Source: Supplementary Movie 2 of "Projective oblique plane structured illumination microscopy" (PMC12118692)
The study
The authors build a light-sheet microscope that sweeps a striped (structured) light sheet through a whole cell and sums the volume optically into one top-down image. Nine such raw projections (three stripe directions, three phases each) are combined into one higher-resolution image. They test it on beads, fixed cells and live cells.

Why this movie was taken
It is one of two live-cell tests of the method. Live human U2OS cells express Sec61-GFP (EGFP-Sec61B), a label for the endoplasmic reticulum (ER), shown in grey; no treatment is described. Single panel. Each frame is a sum projection along z, so ER from different depths overlaps in one plane. Overall imaging rate 2.7 Hz (about 0.37 s per timepoint); the matching figure shows a two-frame average, and whether the movie is averaged too is not stated. The clock is in seconds. Scale bar 10 µm. In the matching figure, the darker top right corner is where the scan ends and registration filled in zeros; it is not biology.

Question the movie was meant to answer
What does the ER look like across the whole cell, and does its shape or arrangement change over seconds, and where?

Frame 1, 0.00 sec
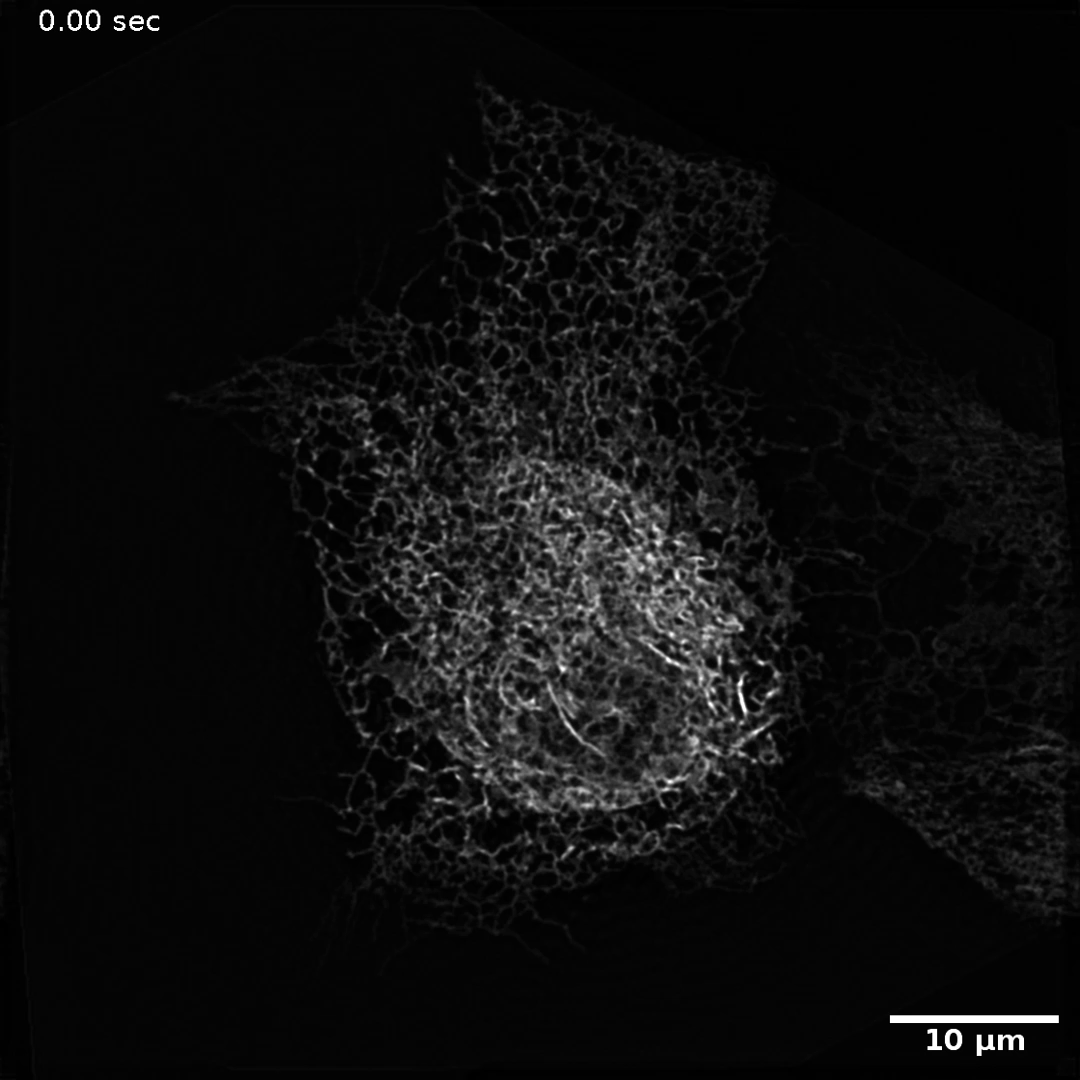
The ER in this U2OS cell is one continuous membrane system, running from the nuclear envelope out to the cell edge. EGFP-Sec61B sits in its membrane, so signal reports how much ER membrane lies along each vertical line. In mammalian cells generally, reticulons and REEPs curve ER membrane into tubules, atlastins fuse tubules at three-way junctions, and microtubule motors and growing plus ends pull new tubules out. The network serves protein and lipid synthesis, calcium storage and organelle contacts, and is usually remodelled within seconds. The movie asks where that happens across a whole cell.

At the start the network is intact and well spread, with no obvious fragmentation or swelling. In the thin periphery, tubules join into polygons about 1–2 µm across, while small, evenly filled patches near the flanks are probably sheets or tubule mats too dense to resolve. Around and over the nucleus the signal is strongest, partly because ER above and below it and the nuclear envelope are summed together. The bright curved lines there may be envelope folds or membrane seen edge-on. Fine ER strands reach into the tapered corners and lower margin. The neighbouring cell is dimmer, probably from lower expression. One frame cannot show which tubules are moving.

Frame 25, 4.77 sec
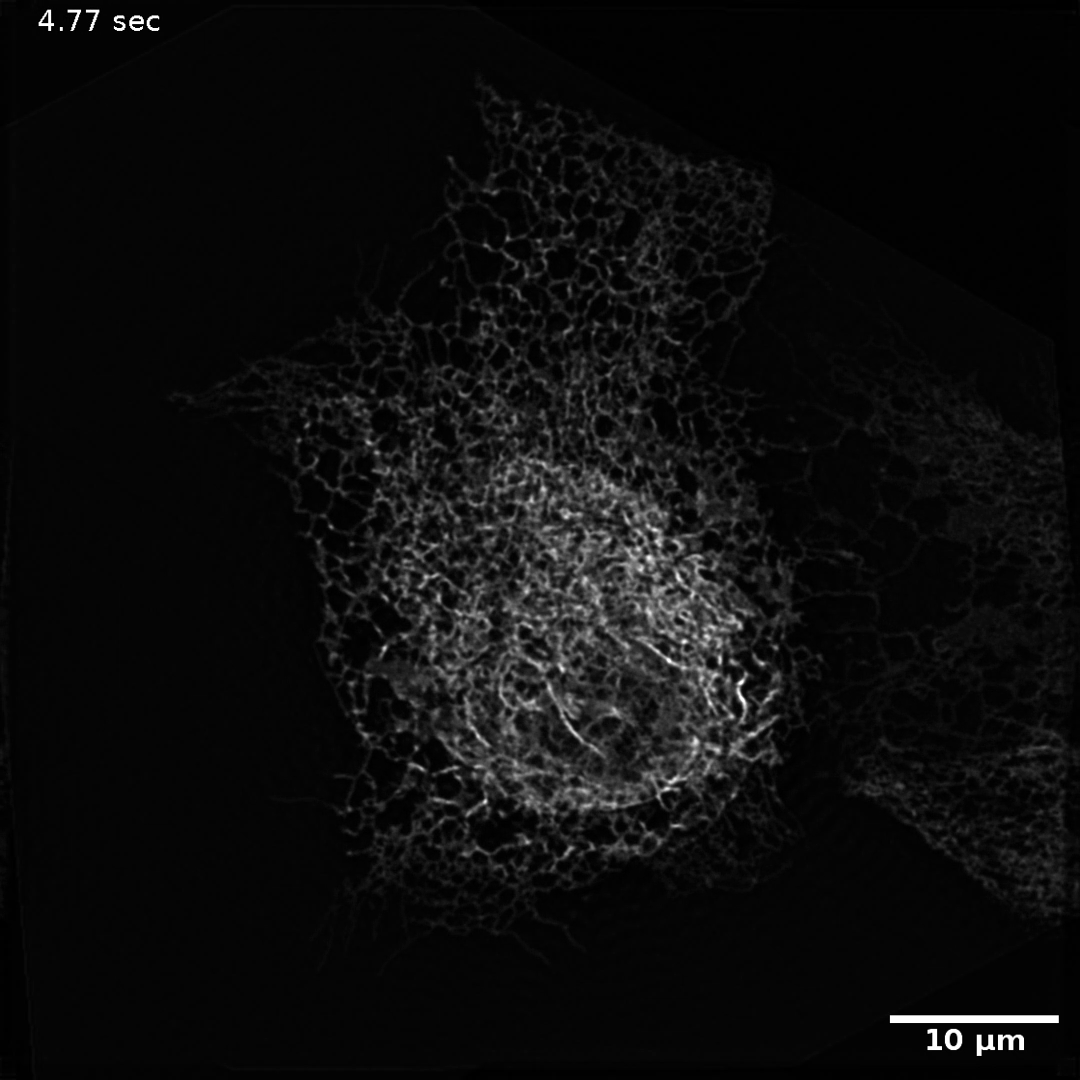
Over about five seconds the ER keeps its overall layout while individual tubules shift and rejoin. In the thin lobe above the nucleus, many polygons change shape or size, and near its left edge the tubules now outline a wider, rounder opening. Because the mesh stays connected, this looks like local remodelling, probably junction sliding, tubule growth and fusion, and thermal or cytoskeletal jostling. Individual fusions cannot be picked out at this spacing.

The clearest movement is at the right flank of the nucleus, where a bright, nearly straight ER element bends progressively into an S. It is probably a flexible tubule bundle or a sheet seen edge-on, buckled by pulling or pushing from its surroundings. The long curved lines over the nucleus barely move, which fits envelope folds better than free tubules. The filled patches at the flanks also persist, so they are stable domains on this timescale. Nothing fragments or retracts broadly.

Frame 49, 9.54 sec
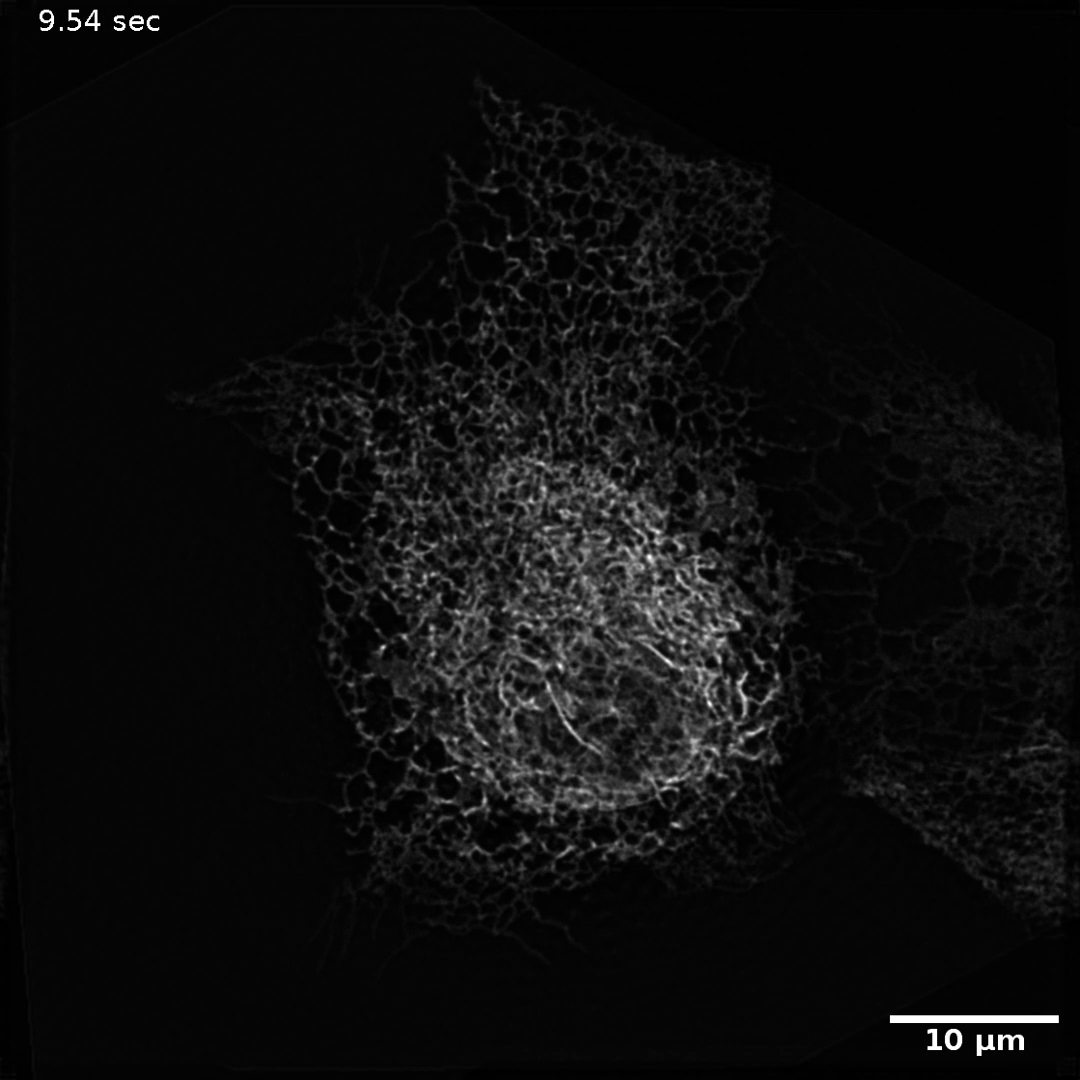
The ER keeps remodelling locally while its whole-cell layout holds. At the right flank of the nucleus, the bright S-shaped element holds its bend until about 6 s, then relaxes to roughly half by 8–9 s, mostly by straightening its lower arm; it never becomes straight. Partial, quick unbending suggests a flexible structure under changing load. As it relaxes, a thin side tubule that had ended short of it now meets it at the bend, so tension along a new connection is one possible load, although contact in a depth-summed image need not be fusion. The element dims only as much as the ER around it, which points to bleaching more than membrane loss.

Along the left margin and below the nucleus, tubules now enclose rounder, more complete openings, and the tubule bordering the left edge of the upper lobe has straightened. Junction sliding under membrane tension, with some tubule fusion, would produce this. In the neighbouring cell, short stubs and curled free ends along one large opening give way to a continuous border by about 7 s, probably by tubules joining, so this mobility is not confined to one cell.

The longest curved line over the nucleus and both flank patches remain, again contrasting stable domains with the mobile mesh.

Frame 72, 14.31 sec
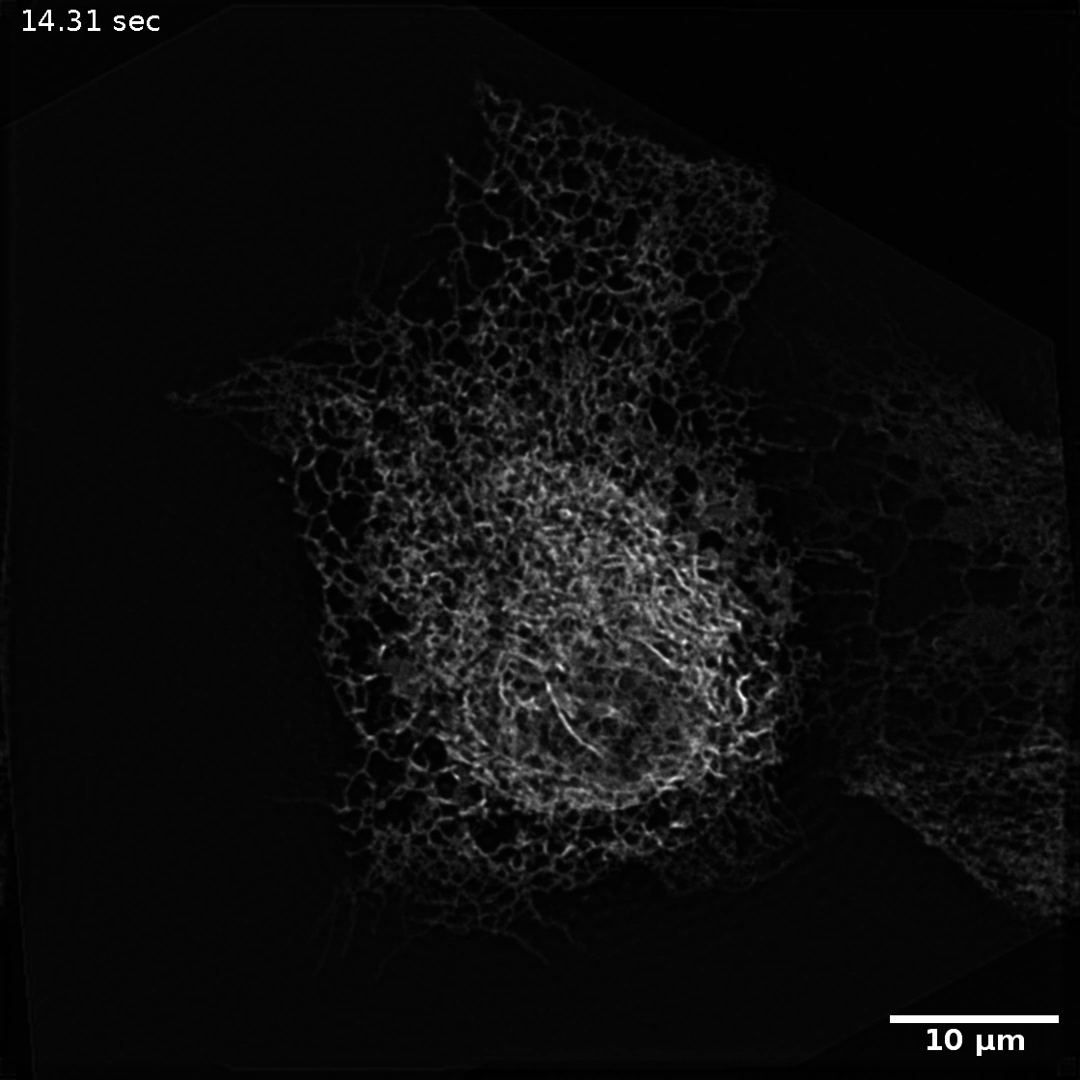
The ER keeps reshaping in place, and the bright element at the right flank of the nucleus sharpens its S again. Its bend stays moderate until about 13 s, then its upper arm kinks more strongly and the S nears its earlier depth by 14 s. The side tubule that had met its middle thins and parts from it shortly before, which would fit release of a sideways pull, but the two changes may only coincide. Renewed bending at one site fits a flexible element held near its ends, with motor, cytoskeletal or organelle forces as possible sources. Its brightness relative to neighbouring ER hardly changes, so this is a change of shape more than of membrane amount.

Just above it, ER strands along the nuclear margin rearrange, some lying as longer, roughly parallel curves, and openings beside the right flank patch become rounder. In the upper lobe, tubules at the left edge redraw the large openings, as junction sliding would do, though tubule breakage or fusion cannot be excluded. The neighbouring cell's sparse mesh also shifts.

The long curved line over the nucleus and both flank patches persist, so remodelling still leaves the cell-wide ER layout intact.

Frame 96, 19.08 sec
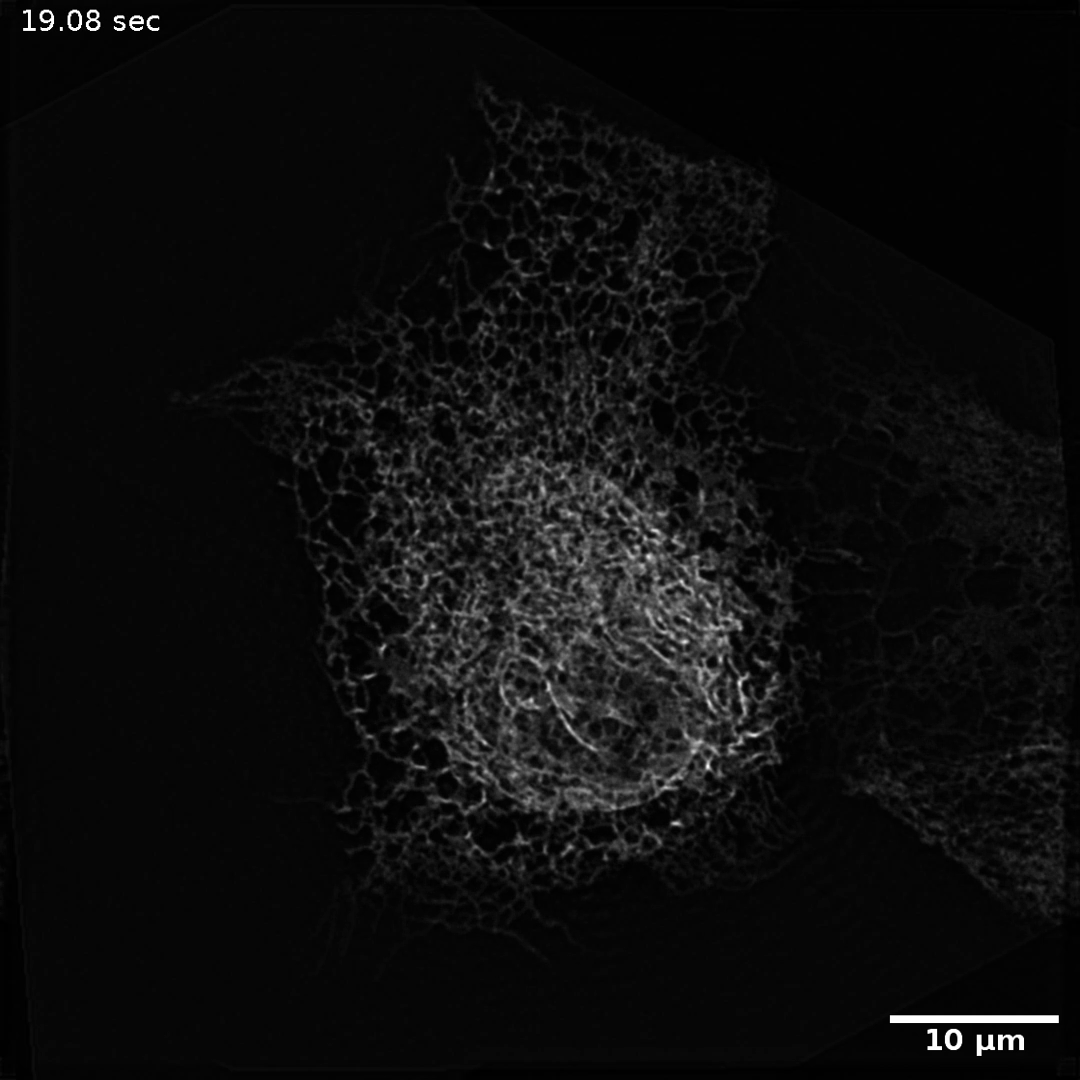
The ER gives up part of a filled domain: beside the right flank patch, a small opening breaks out into the smooth membrane at about 16–17 s and grows to roughly 0.8 µm², bounded by a new bright strand, within about two seconds. A sheet or dense tubule mat can lose ground this way when a fenestration widens or its edge retracts under tension; in other work, ER sheets including those of U2OS cells contain small mobile holes (PMC6314542). The rest of the patch stays in place.

The bright element at the right flank of the nucleus holds its S until about 16 s, then opens to less than half that bend, becoming nearly straight with a hooked upper end. Motor pulling is one possible cause, but passive jostling by neighbouring organelles could do the same.

Just inside it, the short bright line at the upper right of the nucleus dims and its lower half thins, yet it can still be traced in the same place. That fits a stable fold or edge-on sheet whose tilt or overlap changes, more than a free tubule. The long curved line over the nucleus also stays put.

In the upper lobe, tubules close up a rounded polygon about 1.6 µm across, and elsewhere redraw individual openings, while the network remains connected and its cell-wide extent is unchanged.

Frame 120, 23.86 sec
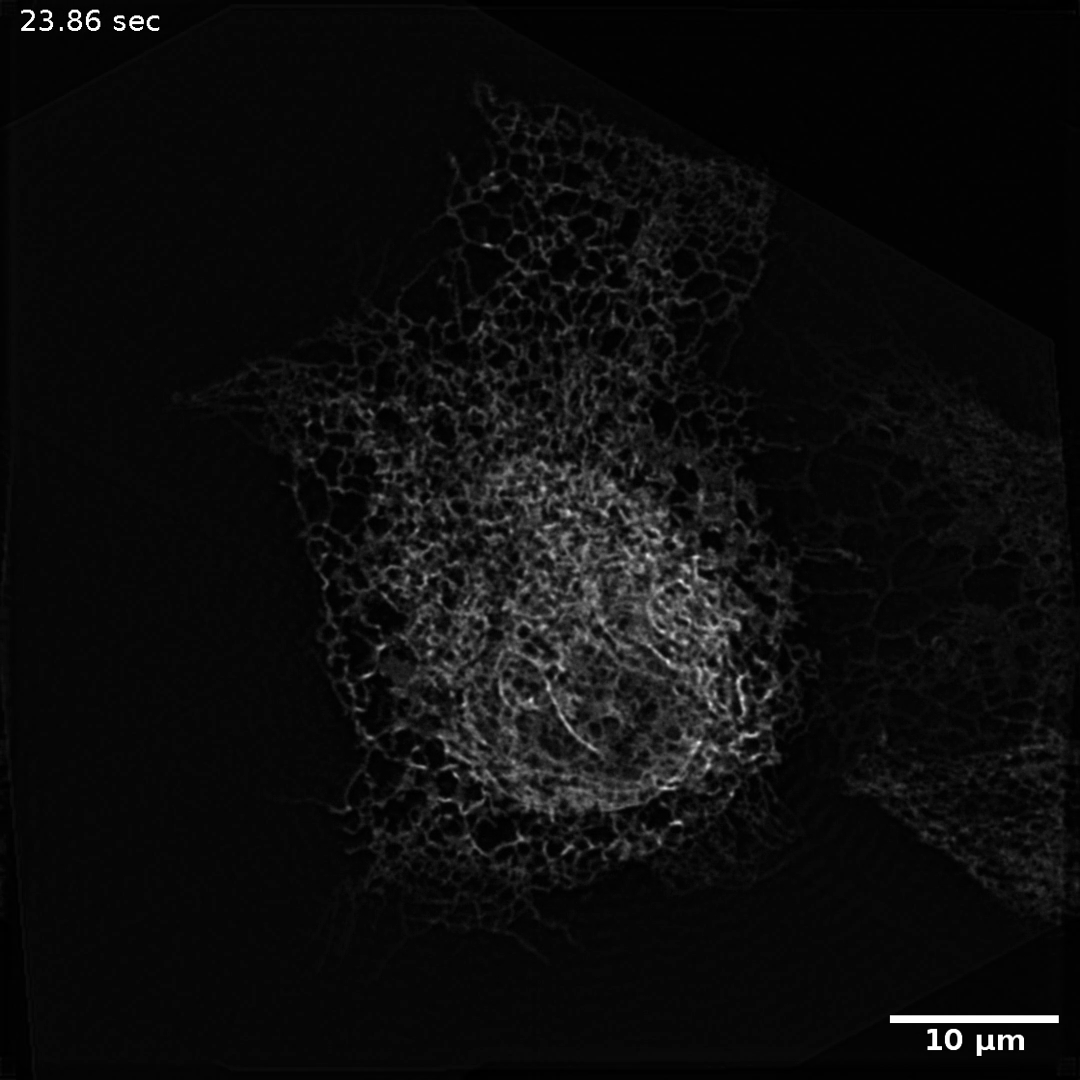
The ER builds a new tubule in view in the neighbouring cell. From a short stub at about 18.7–19 s, a thin tip runs nearly straight across a large empty opening and reaches the far side by about 20.2 s, covering some 4 µm at roughly 2.5–3 µm/s. Such speed suggests motor-driven sliding along a microtubule, which is not labelled; fast ER tubules elsewhere reach about 5 µm/s (PMC8472773). The new tubule fades in its middle within a second, so the first connection was probably unstable, but strands from both sides divide the opening again by about 23 s.

In the main cell, strands at the upper right of the nuclear region that ran as roughly parallel oblique curves outline, late in the interval, a rounded loop about 3 µm across. ER sliding around an organelle could produce this, but summed depths mean the loop may be overlapping strands.

The right-flank element stays nearly straight below a hooked upper end and makes no third S, so its bending is irregular rather than rhythmic.

The opening that bit into the right flank patch keeps its size, so that change lasts beyond a flicker. In the upper lobe, tubules redraw several openings while the mesh stays connected. The long curved line over the nucleus still holds, so it remains a good candidate for an envelope fold.

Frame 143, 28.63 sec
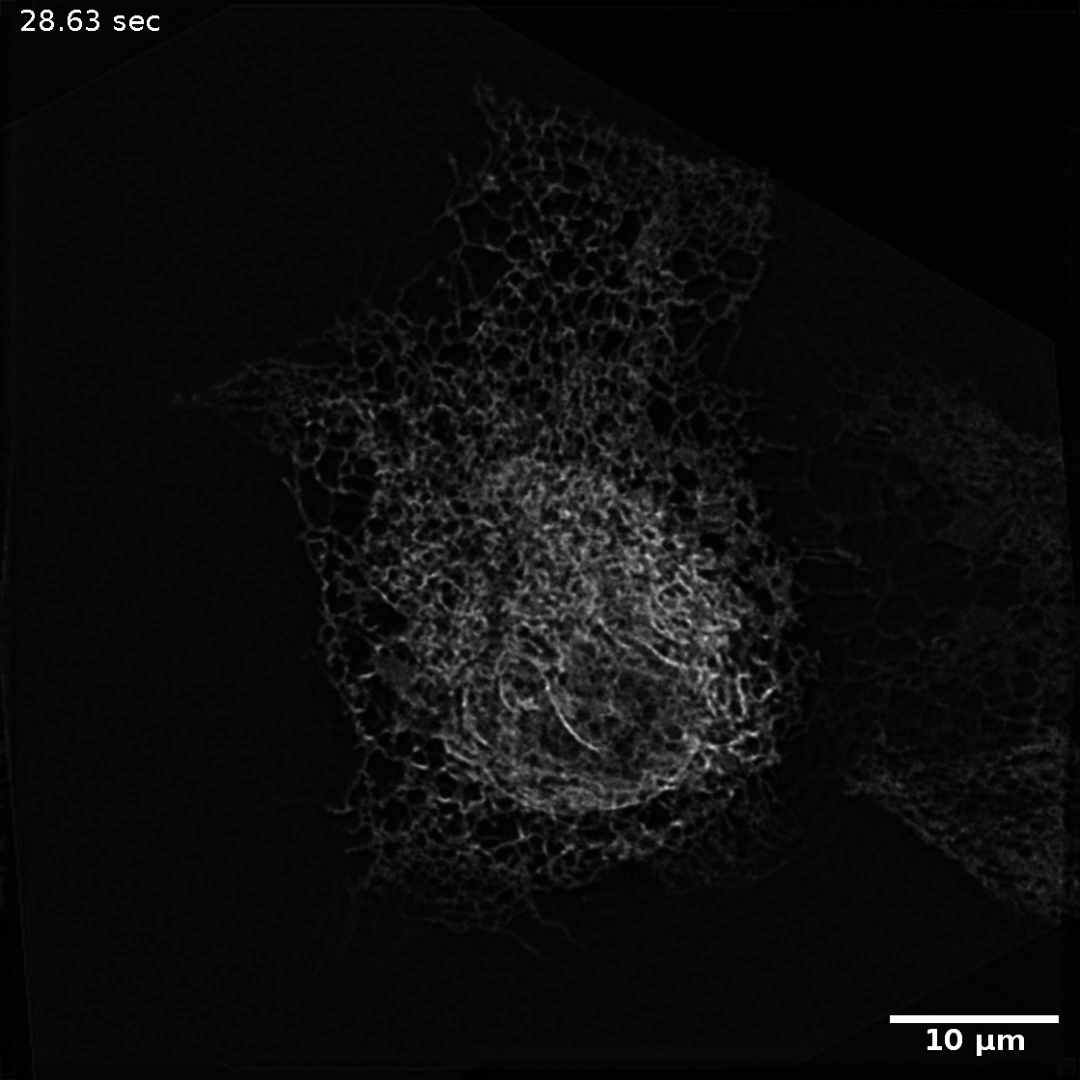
The ER beside the nucleus keeps rearranging, and the rounded loop at the upper right of the nuclear region proves short-lived. Over a few seconds its outline distorts and gives way to smaller curls, so it was more likely a passing arrangement of mobile or overlapping strands than a stable ring around an organelle. Below it, the bright oblique line that had dimmed regains its contrast and lengthens toward the right flank in the same position, so it persisted through the dim phase; membrane tilting back edge-on or a strand joining its lower end could explain this.

The bright right-flank element does not return to its S. Its upper half and a thin strand beside it briefly enclose a small opening, and lower down it meets a neighbouring oblique strand to form an open U, suggesting a small group of connected or overlapping strands rather than one isolated flexible element.

At the right flank patch, the strands along its upper and lower margins stand out more while its interior stays evenly filled, and the opening beside it persists, so this domain keeps its place with altered borders. In the neighbouring cell, two nearly parallel tubules now span the formerly empty opening. In the main cell's upper lobe, tubules round up some openings toward the right edge, as junction sliding under membrane tension could do. The long curved line over the nucleus stays put, and the network remains connected.

